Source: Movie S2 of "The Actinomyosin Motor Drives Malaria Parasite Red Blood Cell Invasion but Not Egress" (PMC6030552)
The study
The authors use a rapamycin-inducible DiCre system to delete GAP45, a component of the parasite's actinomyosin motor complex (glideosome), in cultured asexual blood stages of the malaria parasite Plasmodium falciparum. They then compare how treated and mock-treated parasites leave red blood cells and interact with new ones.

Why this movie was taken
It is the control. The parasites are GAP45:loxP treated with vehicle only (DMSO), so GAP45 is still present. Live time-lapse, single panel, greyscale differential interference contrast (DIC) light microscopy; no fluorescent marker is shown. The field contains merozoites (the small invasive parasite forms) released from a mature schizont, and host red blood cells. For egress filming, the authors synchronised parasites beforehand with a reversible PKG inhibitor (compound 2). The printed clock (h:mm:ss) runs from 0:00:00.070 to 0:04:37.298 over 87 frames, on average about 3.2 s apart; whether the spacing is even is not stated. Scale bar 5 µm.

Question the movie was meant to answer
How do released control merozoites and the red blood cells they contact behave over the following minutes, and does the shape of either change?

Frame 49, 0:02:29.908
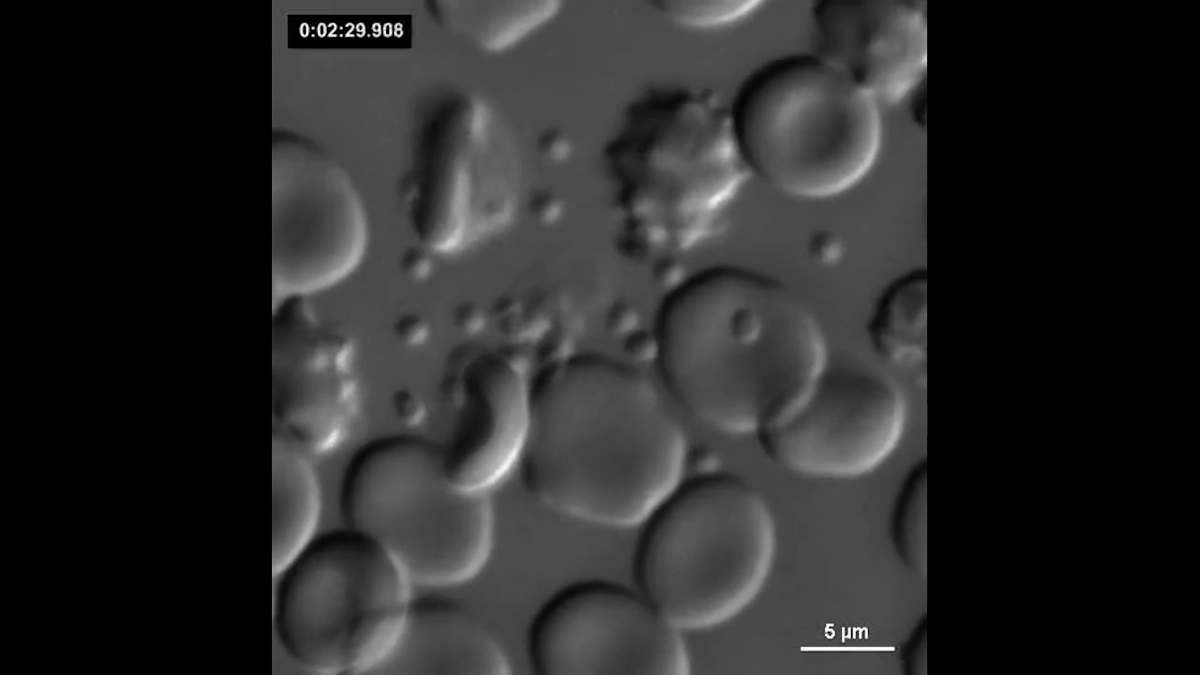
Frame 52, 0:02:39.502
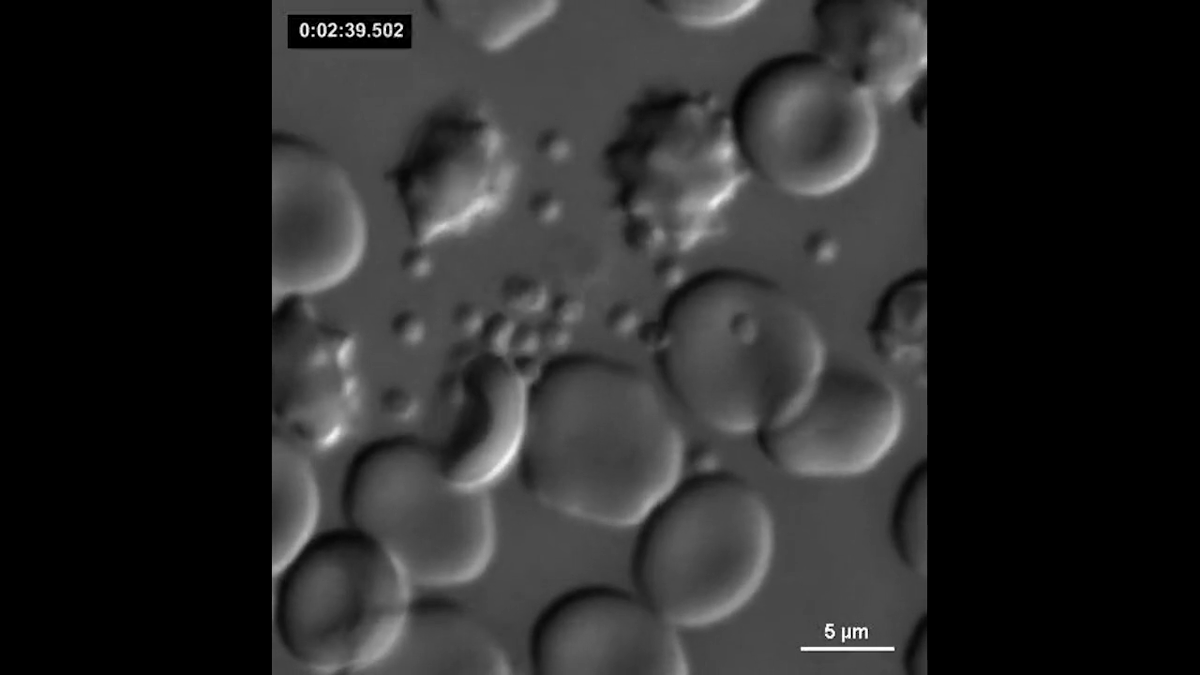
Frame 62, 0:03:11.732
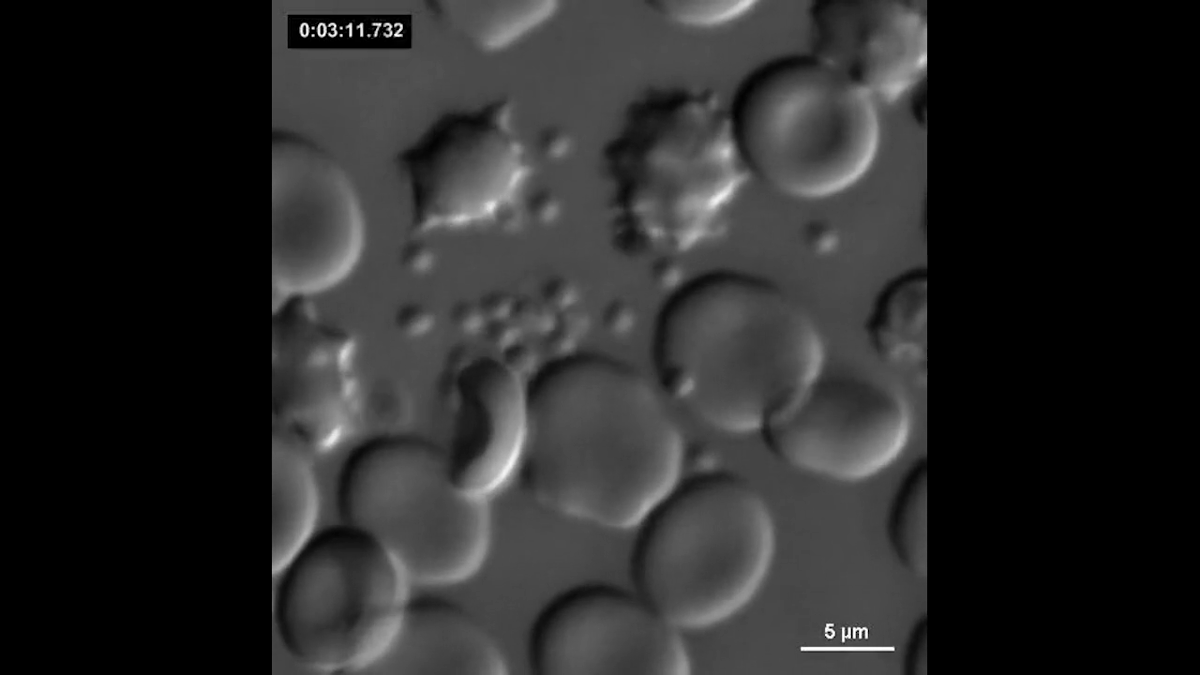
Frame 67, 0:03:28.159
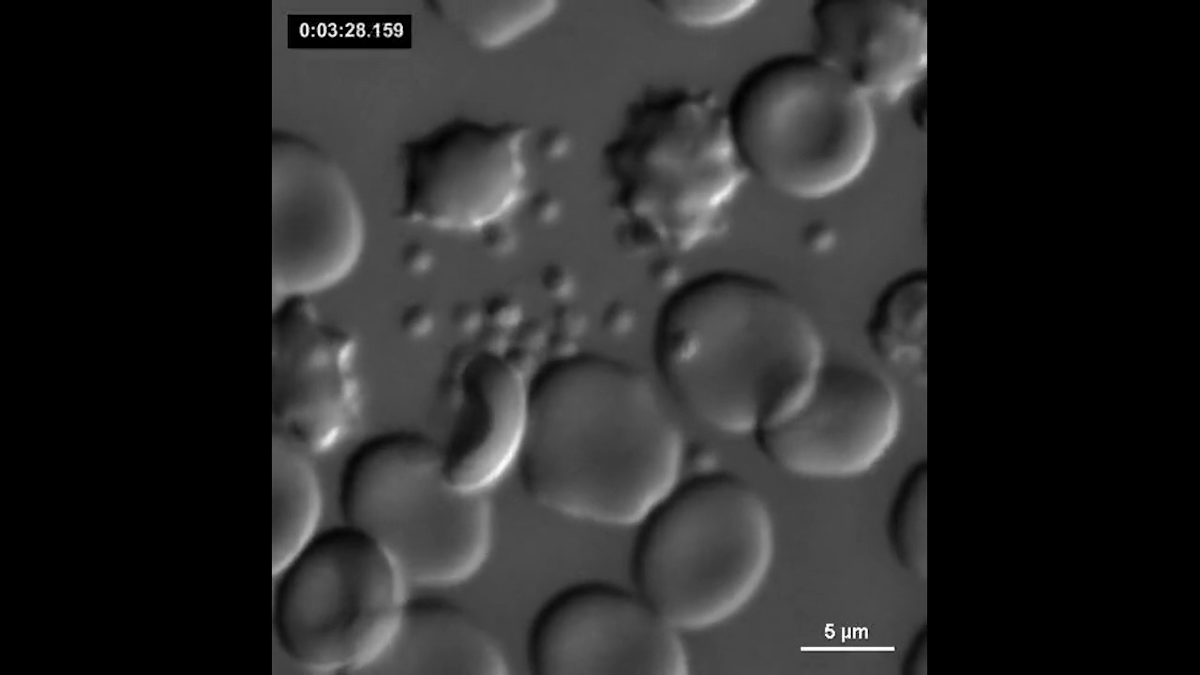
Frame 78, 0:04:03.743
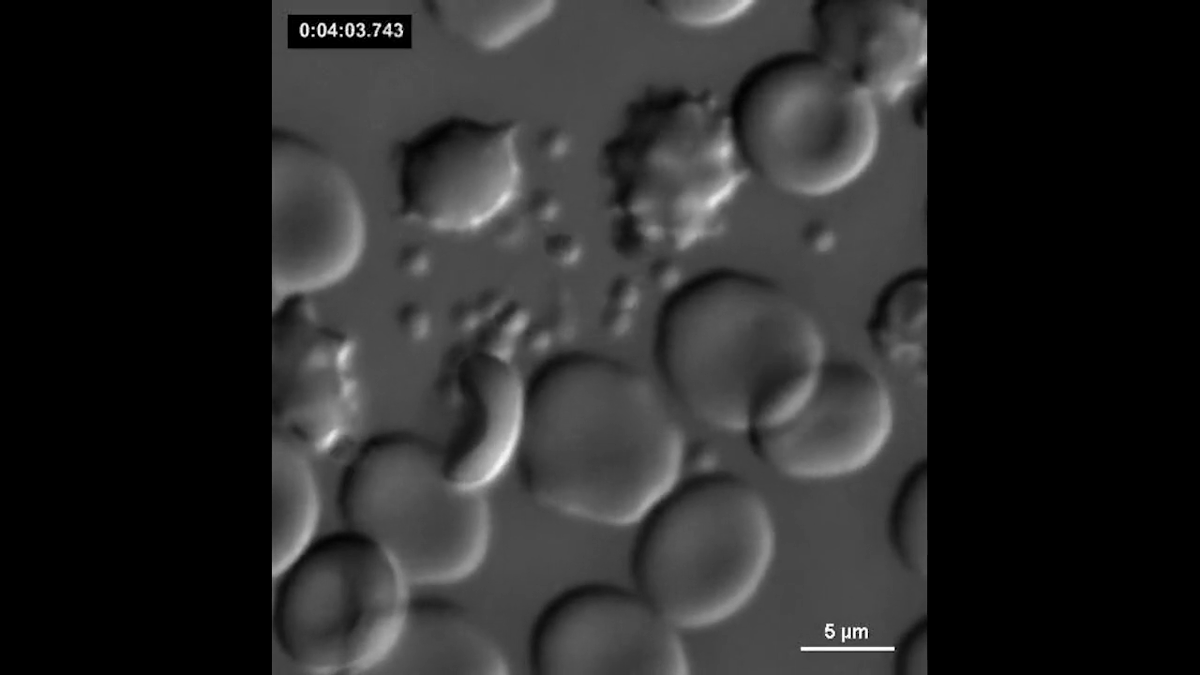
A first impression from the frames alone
A control host spikes while a contacting parasite probably stays outside, which resembles discharge without entry. Seen: a second small body reaches the host's lower face by 136.8 s. The host buckles at 149.9 s and is spiky by 159.5 s. A merozoite-sized body is visible on or beside its lower margin at 169.4, 182, 192 and 198 s, and remains there, blurred, to 277 s. Known (from the notes): spiking usually follows completed entry by about 31-38 s and also occurs when the motor is blocked. Inference: spiking came about 20 s after the second contact and about 3-6 s after the first parasite was last distinguishable. That is too fast for the usual sequence if the first parasite entered at 153 s. A parasite that discharged its rhoptries but failed to enter, despite having GAP45, fits better. If so, spiking without entry is not unique to motor loss and needs a baseline rate in controls.

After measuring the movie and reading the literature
Red cell spikes while contacting parasites stay outside
In this control film one red blood cell turned spiky while two full-sized malaria parasites could still be seen outside it just beforehand, which may show a failed entry attempt of a kind already counted in normal parasites, although an earlier hidden entry cannot be ruled out.

What cannot be decided comes first: this film has no marker for a parasite inside the cell or for discharge, and it starts after contact. Everything below concerns one host cell in one control movie.

When a malaria merozoite enters a red cell, the cell usually turns spiky half a minute or so later. The first reader saw a control cell spike while a merozoite stayed outside and suggested discharge without entry.

The observation holds. The upper-left cell folds and tips for the first 43 s, with a small body on its face in some frames. It then settles, and from about 49 s a merozoite sits on its left margin. Up to 146.7 s this parasite does not visibly sink in. A second body appears on the lower face at 136.8 s. The cell distorts at 149.9 s and is spiky by 159.5 s. A body lies outside the lower margin just after spiking and from 182 s to the end. It is indistinct for two frames around 176-179 s with a free merozoite nearby, and template matching confirms it in only some of the later frames.

The interpretation is only partly supported. Both visible parasites were outside 3 s before the cell buckled. The second had been seen for only about 13 s, whereas summed published phases give roughly a minute from contact to spiking, so the first is an equally good candidate. I put an attempt without entry at about 45%.

Evidence against it: the pause of about 100 s is long, the left parasite vanishes from view during buckling, and 2 of 3 hosts with a body on the face never spiked. The smooth interior of the spiked cell proves nothing, because in the right-hand host a body shrinks in place and fades from view. An earlier hidden entry is about 30%, entry of the left parasite during buckling about 15%, other causes about 10%.

In the knockout film 1 of 3 hosts with a body on the face spikes; the paper reports 8 of 21 egress events. The passages I read give no control rate. A later study does: among DMSO-treated attempts that caused spiking, success was 91% in one line and at most 71% in the others (PMC7644091). Spiking without lasting entry in parasites with a working motor is therefore already in print.

This is one plausible example of a known class, useful mainly as a caution about the control movie. Fluorescent parasites, faster filming and a ring-stage follow-up would decide it.

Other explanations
1. An earlier, unseen merozoite entered during the folding at 0-43 s and spiking is the late result (about 30%). For: vigorous deformation; a small body on the face at frame 6 that is not clear there in frames 10-12; the left-margin body could be another parasite. Against: a delay of about 100 s or more, versus published means of 31-38 s. Not tested: no view of the interior.

2. The first body entered at about 147-157 s as the host buckled, with almost immediate spiking (about 15%). For: it vanishes from the margin, and a small bright patch lies inside the left edge at frames 51-52; PMC8206130 says change towards an echinocyte can begin immediately after entry. Against: distortion starts at frame 49 while the body is still partly outside, with no progressive shrinkage before it. The change of host shape could simply cover it.

3. Spiking unrelated to these contacts, or other causes including entry then ejection (about 10%). For: two other echinocytes are present at frame 1. Against: timing beside two attached merozoites. Published ejections follow echinocytosis and are 13 of 333 DMSO events; here a body was outside by frame 53, just after spiking.

4. The external body is a newcomer: cannot explain frames 45-56; remains possible for frames 59-87. It does not change the external position of both bodies before spiking.

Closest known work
PMC7644091 (opened) is nearest. Live video of DMSO- and rapamycin-treated DiCre motor lines, scoring each attachment that triggered echinocytosis as success (A), ejection (B), deformation without entry (C) or attachment only (D). DMSO success was 91% in one line and at most 71% in the others; 13 of 333 DMSO events were ejections. So spiking without lasting entry is already counted in controls. Differs: MyoA, ELC and MyoB lines rather than GAP45; 3 fps; hundreds of events. Left as new: only one possible example in the GAP45 control film, with a long quiet pause.

PMC4344246 (opened): echinocytosis follows 73-92% of entries after a mean of 31-38 s, and occurs without entry under cytochalasin D and, rarely, anti-basigin. Differs: inhibitors.

PMC8206130 (opened in passages): calcium flux and echinocytosis without entry under R1 peptide or cytochalasin D. Differs: inhibitors, fluorescence.

PMC6030552 (source, opened): spiking without entry in the knockout. Other hits were seen as search results only.

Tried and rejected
Contour area and solidity for spike onset: mask merged with neighbours, not used. Template matching for the left body: low scores (0.57-0.77) from host-edge overlap, so lobe and edge were measured directly. Template matching for the lower body: supports persistence only in some frames after spiking. Automatic distance of the lower body from the margin: locked onto the dark groove or passing merozoites, not used. Search for an internal parasite: nothing in the spiked host after frame 57, but the right-hand host shows a body becoming invisible, so this null does not count. Splice not supported; drift up to 6 px, not enough to explain spiking.

